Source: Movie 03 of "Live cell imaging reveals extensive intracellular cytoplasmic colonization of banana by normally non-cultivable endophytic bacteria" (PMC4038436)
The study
The authors examine fresh shoot tissue, callus, cell suspensions and protoplasts of banana by live imaging, with and without stains, to ask what the small particles seen inside the cells are and whether they include endophytic bacteria.

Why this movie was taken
Most of the work uses the cultivar Grand Naine; this movie is one of the checks in other genotypes, here cultivar Mysore (AAB genome). It shows a fresh, thin (about 50–100 µm) hand-cut section of inner leaf sheath from a sucker shoot tip, mounted in sterile water. Single panel, bright-field, ×100 objective (×1000 magnification). No stain is mentioned, so colours report no marker. It is an x–y–z–t scan: the vertical fine focus is changed during recording, so objects may blur, sharpen or appear because of focus alone. The printed clock runs from 00:00:00 to 00:00:31 (about 31 s). No scale bar.

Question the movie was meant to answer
What can be seen inside the cells of fresh leaf-sheath tissue of this cultivar, and how does it behave over time?

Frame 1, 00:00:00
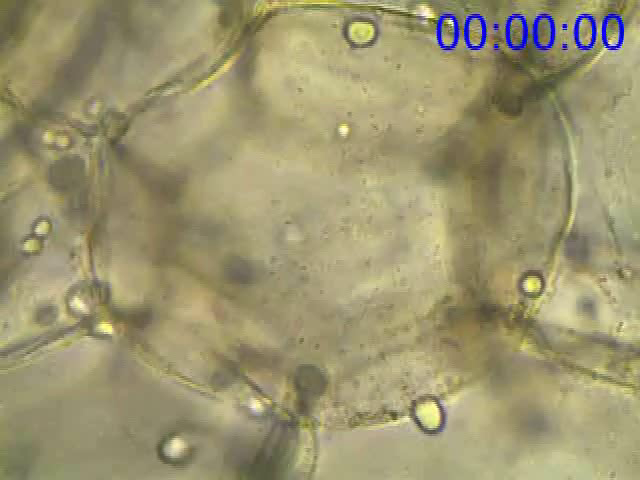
The tissue is ground parenchyma of a banana leaf sheath, and one large polygonal cell fills most of the view, its thin walls joining those of its neighbours at the corners. In living parenchyma of this kind, a large central vacuole usually presses a thin layer of cytoplasm against the wall, and myosin motors running on actin carry mitochondria, plastids and lipid bodies through that layer and its strands. An earlier study of banana shoot-tip sheath, however, detected no large vacuoles [PMC4455319], so a vacuole here is an inference.

At this moment the cell holds many tiny dark particles, about the size expected of small organelles or bacteria. They are scattered across its middle and crowded along its lower margin, where the focal plane probably grazes the peripheral cytoplasm. Far larger, strongly refractile rounded bodies lie near the walls here and in adjoining cells; they are probably starch grains or starch-filled plastids, though oil droplets would also bend light this way. No nucleus can be identified with confidence.

Without a stain, form alone cannot separate mitochondria, vesicles and bacteria, so the experiment turns on movement: directed travel along tracks would suggest streaming, jitter in place Brownian motion, and independent swimming motile bacteria. A single frame shows none of these, nor does it prove that the cut cell is alive. Because focus will be shifted, particles that merely appear or vanish will not count as movement.

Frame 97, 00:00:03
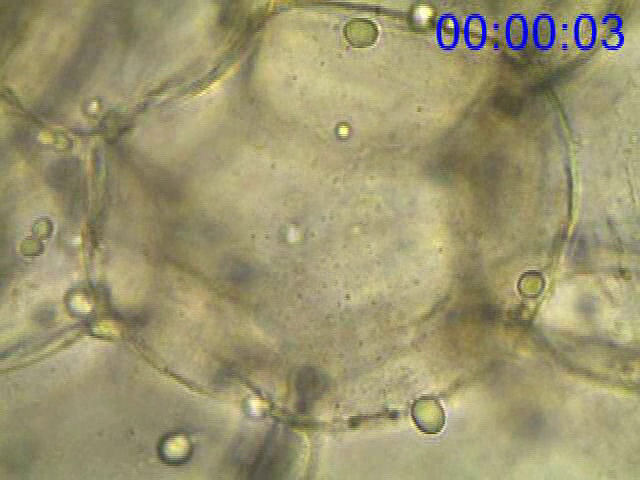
The cell's fine particles are already moving on their own, because focus stays still for about the first 1.3 seconds and individual dots in mid-cell can be followed as they wander. Each drifts by roughly its own width in a second, with no shared direction, while granules on the lower wall and particles in the right-hand neighbour hold their places. Section drift therefore cannot be the cause. Undirected wandering of this kind fits Brownian motion in a fluid space; slow transport or weak swimming could look similar, and neither bacterial identity nor a living cell follows from it.

The large refractile bodies stay anchored beside the walls, so streaming is not visibly carrying them. They then lose their bright centres and gain thin, sharp outlines because focus is moving through them, not because their contents change. Some neighbours remain bright, so the bodies lie at different depths. Their smooth interiors still fit starch grains or starch-filled plastids, without excluding oil.

The dark granules on the lower wall probably adhere there or sit in still cytoplasm. The fine particles just inside that wall become sparser as focus shifts, which fits the earlier idea of a grazed peripheral layer. Tiny particles remain across the cell's middle at the new depth, so the mobile ones occupy more than one plane.

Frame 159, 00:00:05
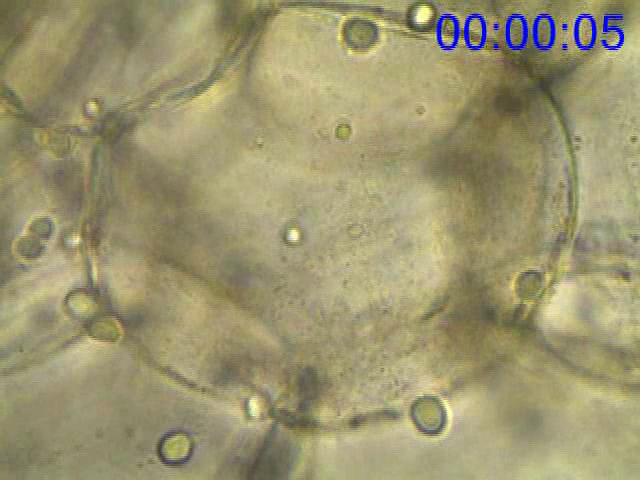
Over these two seconds, the cell still shows no bulk streaming. In tobacco leaf cells, organelles and cytosol move at mean speeds of about 0.6–1.5 µm per second, and the fastest myosin-driven membranes at about 3 [PMC4591342], yet every large refractile body keeps its lateral position. The cytoplasm around them may be quiet, or the bodies may be too heavy or too firmly held to be carried, so this does not show that the cell is dead.

Focus accounts for their changing look: bodies by the upper and right walls darken and blur, while a small one in mid-cell turns bright. This and two other small bodies lie away from the side walls and also stay put, so they are probably held in thin cytoplasm against one of the cell's broad faces rather than floating free in the vacuole.

Granules come into view along the right wall and more of the row on the lower wall sharpens, which fits a thin peripheral layer. Fine particles between mid-cell and the lower wall can be followed for a second or two, and they wander about twice as far as particles in the right-hand neighbour. Focus is moving, so part of this is apparent, but it agrees with the undirected wander seen at the start.

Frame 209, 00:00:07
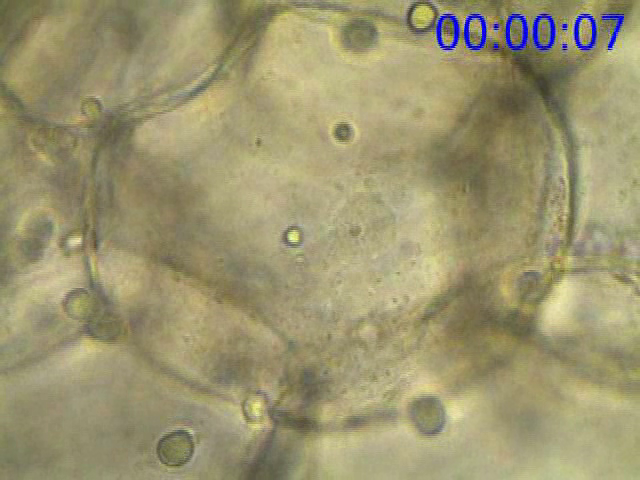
The focal plane is probably entering the thin cytoplasm over one face of the cell, where a likely nucleus comes into view. A faint, finely granular oval emerges in mid-cell around one of the small bodies I had placed in cytoplasm, and that body shrinks from a pale ring to a dark dot. The oval would be the nucleus and the dot its nucleolus, so I would revise my earlier reading of that body, though without a DNA stain a cytoplasmic patch with a granule remains possible.

Along the right wall, granules now lie in a narrow band between the wall and a faint inner line, probably cytoplasm bounded by the tonoplast. Fine particles also sharpen across the lower half of the cell, again with focus.

The large refractile bodies stay anchored, so there is still no bulk streaming. The fine particles' pattern shifts, but with focus changing, their wander can no longer be told clearly from the apparent motion of held particles.

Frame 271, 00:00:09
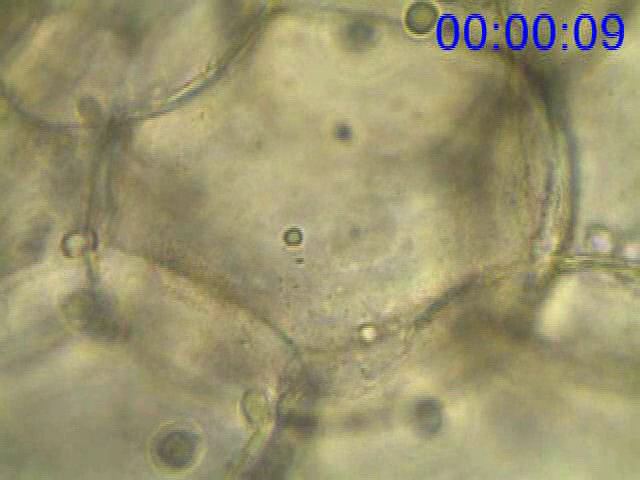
The large bodies and the small mid-cell ones stay in place for two more seconds, so the cell still shows no bulk streaming. The likely nucleus fades together with its central dot, neither shifting sideways. Their shared depth fits a nucleus and nucleolus in thin cytoplasm on one face of the cell, but does not prove it.

The cell's lower end appears to slope with depth. Its former lower wall blurs while walls farther in sharpen and converge, and granules remain between the two positions. Many of the fine particles there therefore probably lie in cytoplasm lining a slanting wall, which strengthens the grazed-layer reading over a vacuole full of particles for that margin.

A small refractile body near that margin brightens in place, and rounded bodies, perhaps plastids or starch grains, emerge beside the wall in the right-hand neighbour, both with focus. Fine particles thin out over mid-cell, and while focus is moving their motion cannot be told from that of held particles.

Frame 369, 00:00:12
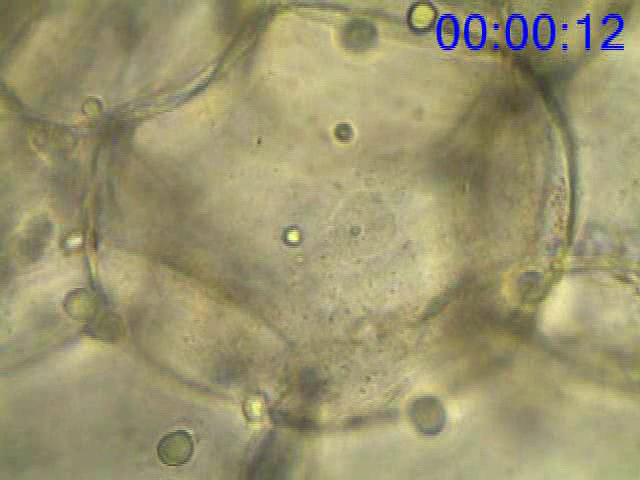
The cell shows the same arrangement again as focus reverses and comes back, so its larger contents are held in place and not streaming. The likely nucleus returns in mid-cell at its earlier position, now with a clearer granular outline and central dot. That makes a real structure at fixed depth more convincing, and a nucleus with its nucleolus remains the best reading, though unproven without a DNA stain.

The lower walls converge farther in at the deepest part of the excursion, then give way to the outer wall again, with granules spread across the slope between. This supports cytoplasm lining a slanting wall. Granules also crowd along the right wall, in the narrow presumed cytoplasmic band.

One tiny particle beside the bright mid-cell body keeps its place before and after the focus change, so it is probably held there and not swimming. Most other fine particles still cannot be matched between moments, leaving jitter, local transport and swimming unresolved.

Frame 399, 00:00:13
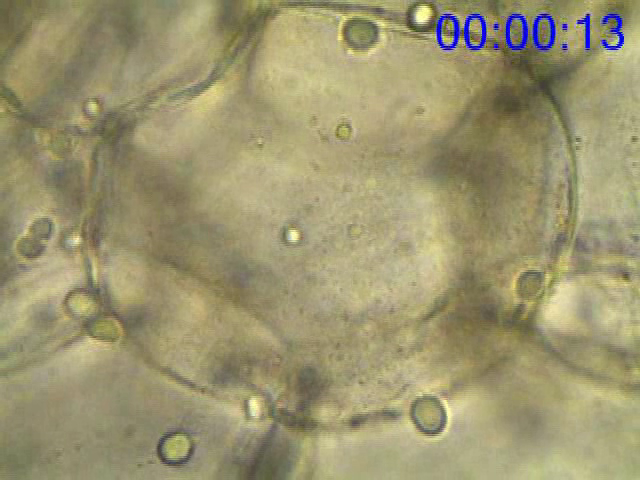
The cell's larger contents stay anchored for another second and bulk streaming is still not visible, while focus moves through its thin peripheral cytoplasm. The outline of the likely nucleus fades, but its central dot remains in place and turns from dark to a pale ring, just as the small body above it does. This slightly weakens the nucleolus reading: a refractile droplet or small plastid lying against the nucleus would behave the same way, though a dense nucleolus could too.

In the left-hand neighbour, a blurred body sharpens into two touching ones, perhaps paired starch grains or plastids; nothing shows them dividing. In the right wall's cytoplasmic band, granules become clearer lower down, but focus explains this without transport.

A tiny particle in the upper part of the cell also holds its position while changing from dark to pale, so it is probably attached or held in still cytoplasm. Most finer particles can be followed only briefly while focus shifts, too briefly to describe how they move.

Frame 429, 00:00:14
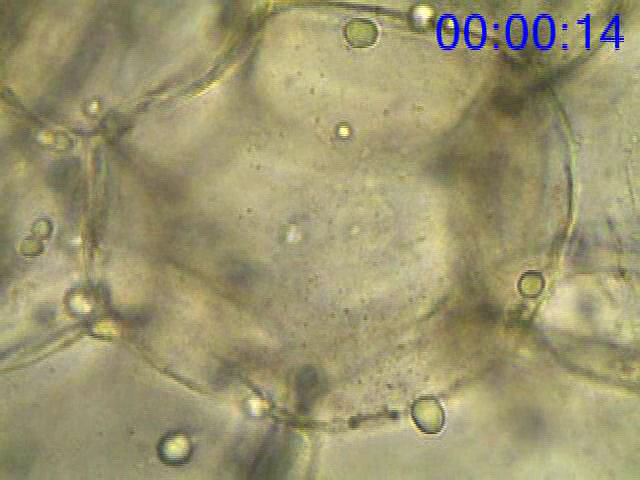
The cell still shows no bulk streaming: for another second its large refractile bodies hold their places while focus passes through the peripheral cytoplasm. The body against the right wall sharpens into a smooth, thin-edged sphere without moving. That still fits a starch grain or starch-filled plastid, with an oil droplet possible.

Of the small bodies in mid-cell, the one beside the likely nucleus dims as the one above it turns bright, both in place. They probably sit at different depths, as they would in cytoplasm lining a curved cell face, though different sizes could also shift when each looks brightest. The presumed nucleolus persists as a faint pale spot, so its identity is no clearer.

The dark row on the lower wall resolves into separate granules, probably small organelles or bacteria held at the wall. Focus is now back in the plane it crossed at 00:03, which allows a fair comparison: the wall granules and the particles in the right-hand neighbour recur in nearly the same pattern, whereas the fine dots in mid-cell do not. The mid-cell dots have therefore rearranged over these eleven seconds, as the early wander would predict, while those at the walls are held.

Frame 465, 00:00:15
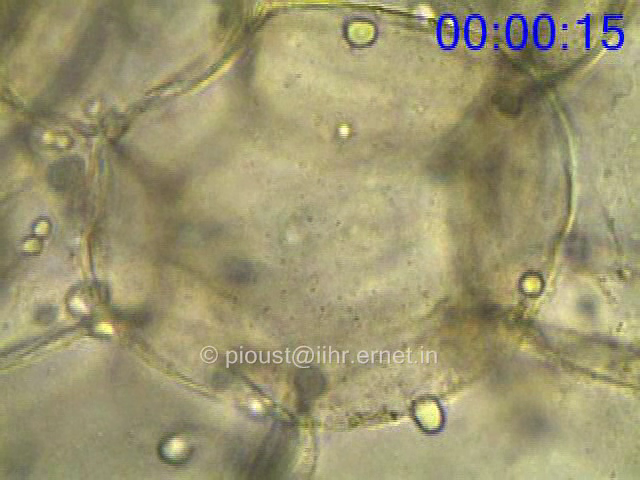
Focus comes back to the plane in which the movie opened, and the cell answers the movement question: its held and its mobile contents separate. The large bodies, the right wall's granule band and the particles in the right-hand neighbour reappear as they were at 00:00, but the dots across mid-cell have almost completely rearranged in fifteen seconds. Dots followed within this second also wander farther than those held particles, without streaming of the larger contents.

As focus shifts, the body against the right wall, the touching pair in the left-hand neighbour and those on the upper and lower walls gain bright centres together. They act as small lenses, denser optically than their surroundings, as both starch and oil would. A dense lens concentrates light on its objective side, so focus is probably now moving toward the objective. The body on the lower wall is distinctly egg-shaped, whereas surface tension would usually round a free oil droplet. This modestly favours a starch grain or starch-filled plastid, at least for that one.

The likely nucleus and its presumed nucleolus almost fade from this plane, with no sideways movement. The granule row on the lower wall softens but keeps to the same stretch, so those particles are probably held there.

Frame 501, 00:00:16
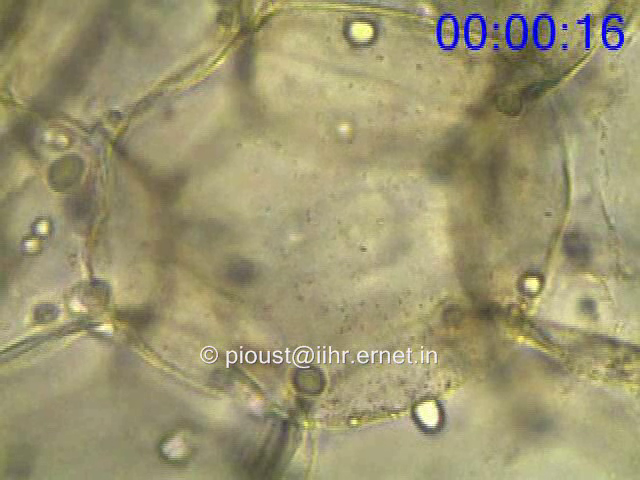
The cell still shows no bulk streaming, as focus moves on through its peripheral layer and another set of inclusions comes into view. A rounded body just inside the lower wall, another in the left-hand neighbour and a third at the lower right corner gain thin outlines where they had been blurs. The large bodies are therefore distributed over several depths around the walls, as starch-bearing plastids held in peripheral cytoplasm would be, though oil remains possible.

The dark granule row on the lower wall fades, leaving a small refractile spot, while many fine particles sharpen farther in. This again fits particles in cytoplasm lining a slanting wall.

Two dark particles come into view with focus. The one near the right wall keeps its place and is probably held in quiet cytoplasm. The one in mid-cell stays close to where it appeared for a fraction of a second, but it lies among dots that wander about their own width in a second, so slow jitter is as likely as tethering. The likely nucleus is too faint here to test its identity.

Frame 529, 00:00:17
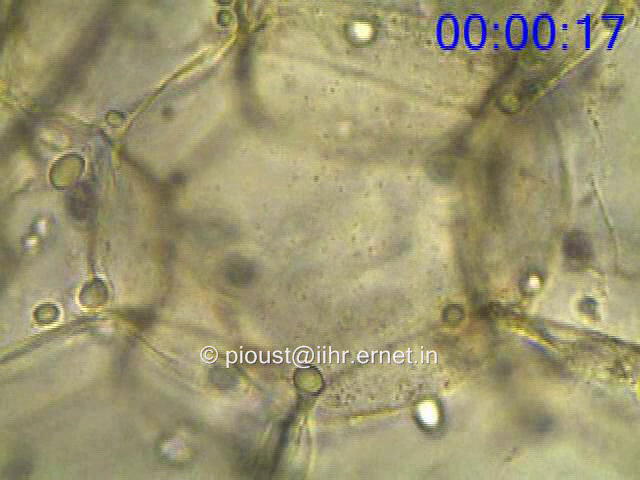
The cell still holds its large inclusions in place, with no bulk streaming, as focus moves on through its slanting margins, probably toward the objective, and reveals more bodies at the corners where walls meet. Beside the left wall, a vague mass resolves into a smooth, thin-edged body at the lower corner, while others sharpen at the lower and right-hand corners. Peripheral cytoplasm is often thicker in such angles, so plastids probably settle or are held there.

In the left-hand neighbour, a larger body gains a crisp oval outline. With the egg-shaped body on the lower wall, this makes a second non-spherical inclusion, which modestly favours starch or starch-filled plastids over free oil droplets, though pressing against a wall could also deform a droplet.

Fine granules sharpen along the upper right margin and stay dense on the lower slope, again fitting a lining of cytoplasm. The dark mid-cell particle is lost as focus shifts, so its disappearance is no evidence of swimming.

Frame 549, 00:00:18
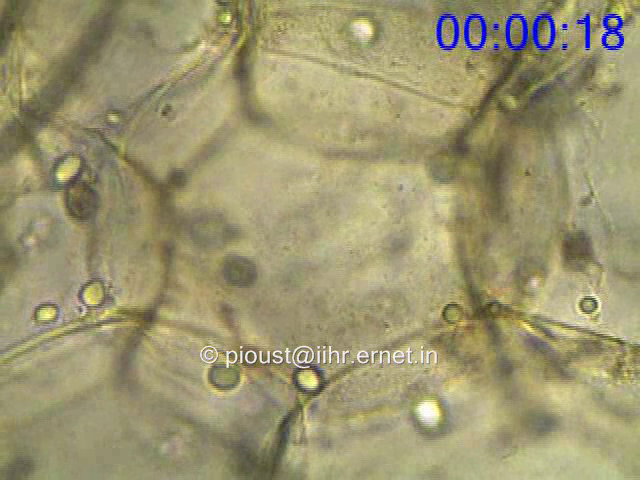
The cell still holds its large inclusions in place, with no bulk streaming, as focus continues, probably toward the objective. Inner walls sharpen on the left, upper and right sides, not only below, so the cell probably narrows all round on this side of its widest plane as well as at the far end seen earlier, though these walls could belong to cells overlying it. Granules on the lower slope fade as that layer leaves focus.

In the left-hand neighbour, the oval body and two corner bodies gain bright centres while the dark body touching the oval resolves an outline and uneven interior. Lying nearer the objective would explain its late sharpening. Its texture could mean a plastid with several inclusions rather than a single smooth grain, but overlapping blur could mimic this. Another body resolves as a smooth disc near the lower wall.

On the sloping upper left side of the cell, a blurred spot sharpens in place into a tiny dark, possibly paired particle. It is probably held there, in the cell's own lining or in a cell overlying it, and neither its identity nor any division can be read from its shape. Other fine particles cannot be judged while focus changes this fast.

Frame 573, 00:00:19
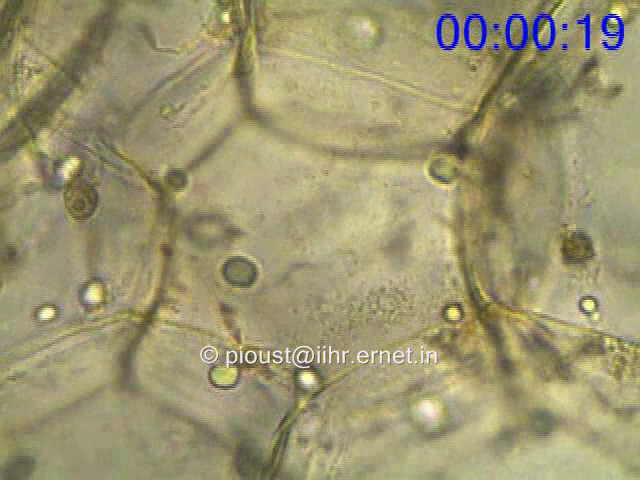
The cell still holds its large inclusions in place, with no bulk streaming, as focus reaches cytoplasm along what is probably its near side, toward the objective. A dense patch of fine granules sharpens just inside the lower slope, farther in than the granules seen before, as expected of a particle-rich lining on a wall that tapers inward. The patch could be organelles, bacteria or both, and no granule in it is seen to travel.

In the left-hand neighbour, the textured body now shows a crisp outline and a rounded inner structure that stays put, making overlapping blur less likely. A plastid with inclusions fits; a nucleus with a nucleolus is possible, but the body is barely larger than the smooth inclusions. A dark body in the right-hand neighbour also looks grainy, while the mid-cell body sharpens as a smooth disc, so the inclusions are probably of more than one kind.

The possibly paired particle on the sloping upper left side turns pale in place, which supports its being held there.

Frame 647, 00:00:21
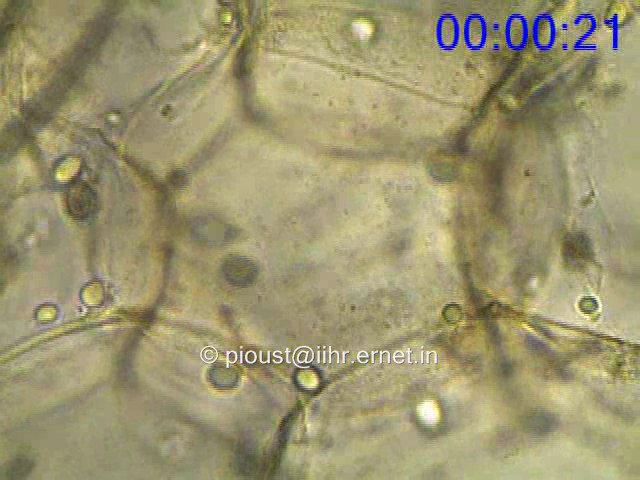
The cell still holds its large inclusions in place, with no bulk streaming, as focus goes a little farther toward the objective and then, from about 00:20, returns. At that turning point, the grainy body in the right-hand neighbour sharpens in place into a crisp-edged body with a mottled interior, resembling the textured body on the left, whose inner structure now looks like a ring. Blur is therefore an unlikely cause of either texture. One such body in each of these two cells keeps a compact nucleus with a nucleolus open, but a plastid with inclusions fits too, and both look denser than the faint oval I took for this cell's nucleus.

The granular patch on the lower slope keeps the same fine pattern on the way out and on the way back, about two seconds apart, and fades only as focus leaves it. Its granules are therefore individually held, as in a stable layer of peripheral cytoplasm against the wall, unlike the wandering dots in mid-cell. The tiny particle on the upper left slope goes from pale back to dark in place, again as a held particle would.

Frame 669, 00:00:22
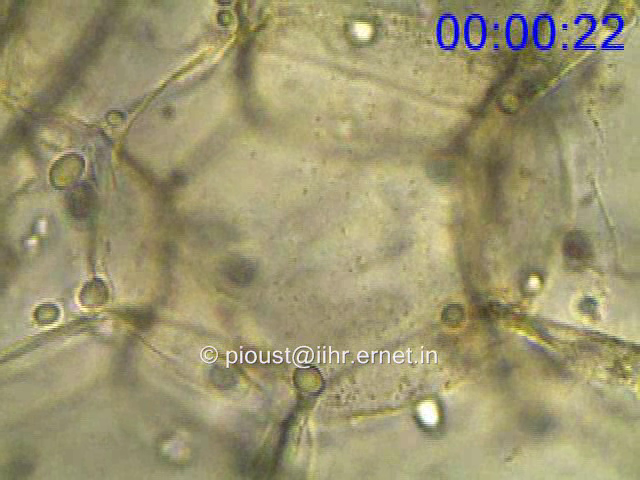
The cell still holds its large inclusions in place, with no bulk streaming, as focus returns through its slanting margins. In the left-hand neighbour, the oval body and two corner bodies give up their bright centres and regain thin outlines, reversing what they did on the outward sweep. Their contents therefore have not changed; they behave as smooth, refractile inclusions, still best read as starch grains or starch-filled plastids.

The textured body touching the oval passes straight into a dark blur. That is no sign of a different nature, because it came into focus nearer the turning point and so lies nearer the objective; focus now leaves it on the side where the smooth bodies darken as well. The case for a second kind of body rests instead on its texture when sharp: a plastid with inclusions or a compact nucleus.

Granules farther out on the lower slope sharpen as the inner patch softens, again as expected of particle-rich cytoplasm lining a tapering wall. Tiny dots beside one corner body stay put before blurring, so they are probably held there. Focus changes too fast here to judge the other fine particles.

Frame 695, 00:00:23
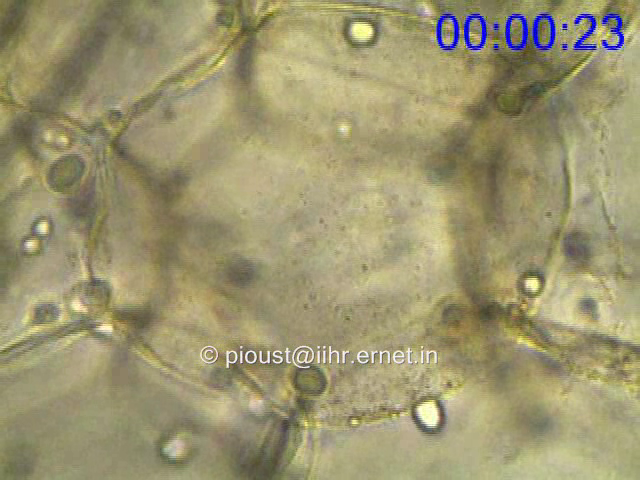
The cell still holds its large inclusions in place, with no bulk streaming, as focus moves back through its margins. In the left-hand neighbour, the touching pair regains sharp outlines and bright centres while the oval body dulls, so these smooth bodies lie at different depths. Two small pale bodies above the oval also become clearer, making that cell corner rich in inclusions, probably small plastids or starch grains.

Along the wall running up from that corner, a narrow lens-shaped zone gradually appears between two wall edges. It could be a small intercellular space where neighbouring cells separate, but an earlier study detected no such spaces in banana shoot-tip sheath [PMC4455319], and a flattened body against the wall or a tilted wall could look similar. Such spaces often house endophytes in other plants, but no distinct particles can be made out in this one.

On the lower wall, the outer granule row returns to the stretch it occupied before, again as held particles would. Dots in mid-cell can be followed for a fraction of a second and shift somewhat more than particles in the right-hand neighbour, but focus is moving, so this only agrees with their earlier wander.

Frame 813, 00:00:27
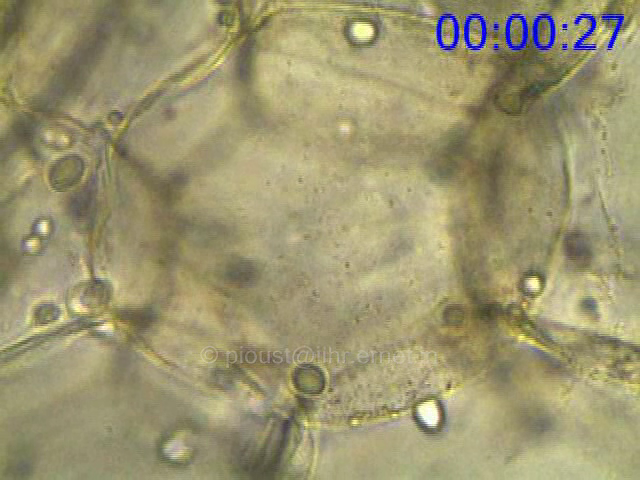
The cell's mid-cell particles wander while everything around them holds still, which two pauses in focus now show again. Focus first moves back to about the opening plane and rests there near 00:25, then shifts quickly to a plane close to that of 00:23 and rests there from just before 00:27. In both pauses the large refractile bodies, the granules on the lower wall and the particles in the right-hand neighbour keep their places, so the section is not drifting, while individual mid-cell dots shift from moment to moment.

The dots go more than twice as far in a second as the particles in the neighbour, even with focus changes counted. Brownian motion is the simplest explanation; slow transport or weak swimming could add to it. Because focus changed between the pauses, no single dot can be carried across the whole four seconds. A particle beside the right wall holds its place throughout, so some particles are tethered and others are free.

The cell still shows no bulk streaming, and none of this separates bacteria from organelles.

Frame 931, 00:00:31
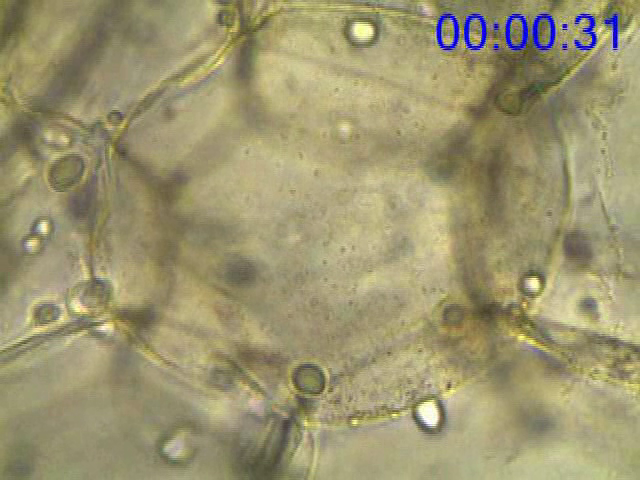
The cell's fine particles are moving in their own right: focus is constant for these four seconds, the walls and large refractile bodies do not shift, and yet the dots across mid-cell keep rearranging. Individual dots can be followed for up to the whole interval. They move about their own width in a second, and the farthest strays only some three widths in four seconds. Their mean square displacement grows nearly in proportion to time over the first second, with no shared direction, which is what Brownian motion in a fluid predicts. No long, straight run was found among those that could be followed, and no bulk streaming is visible.

Granules on the lower wall and slope and particles in the right-hand neighbour move about a quarter as far and then no farther, so they are confined. Mobile dots fill the middle of this cell at several depths, which suggests a fluid space, vacuolar sap or the inside of a cell opened by the cut, more than a thin layer of cytoplasm. Dots also fade in and out, probably by crossing the shallow plane of focus.

The movie ends without separating bacteria from organelles: jitter alone proves neither bacterial identity nor a living cell, and a DNA or viability stain would be needed.

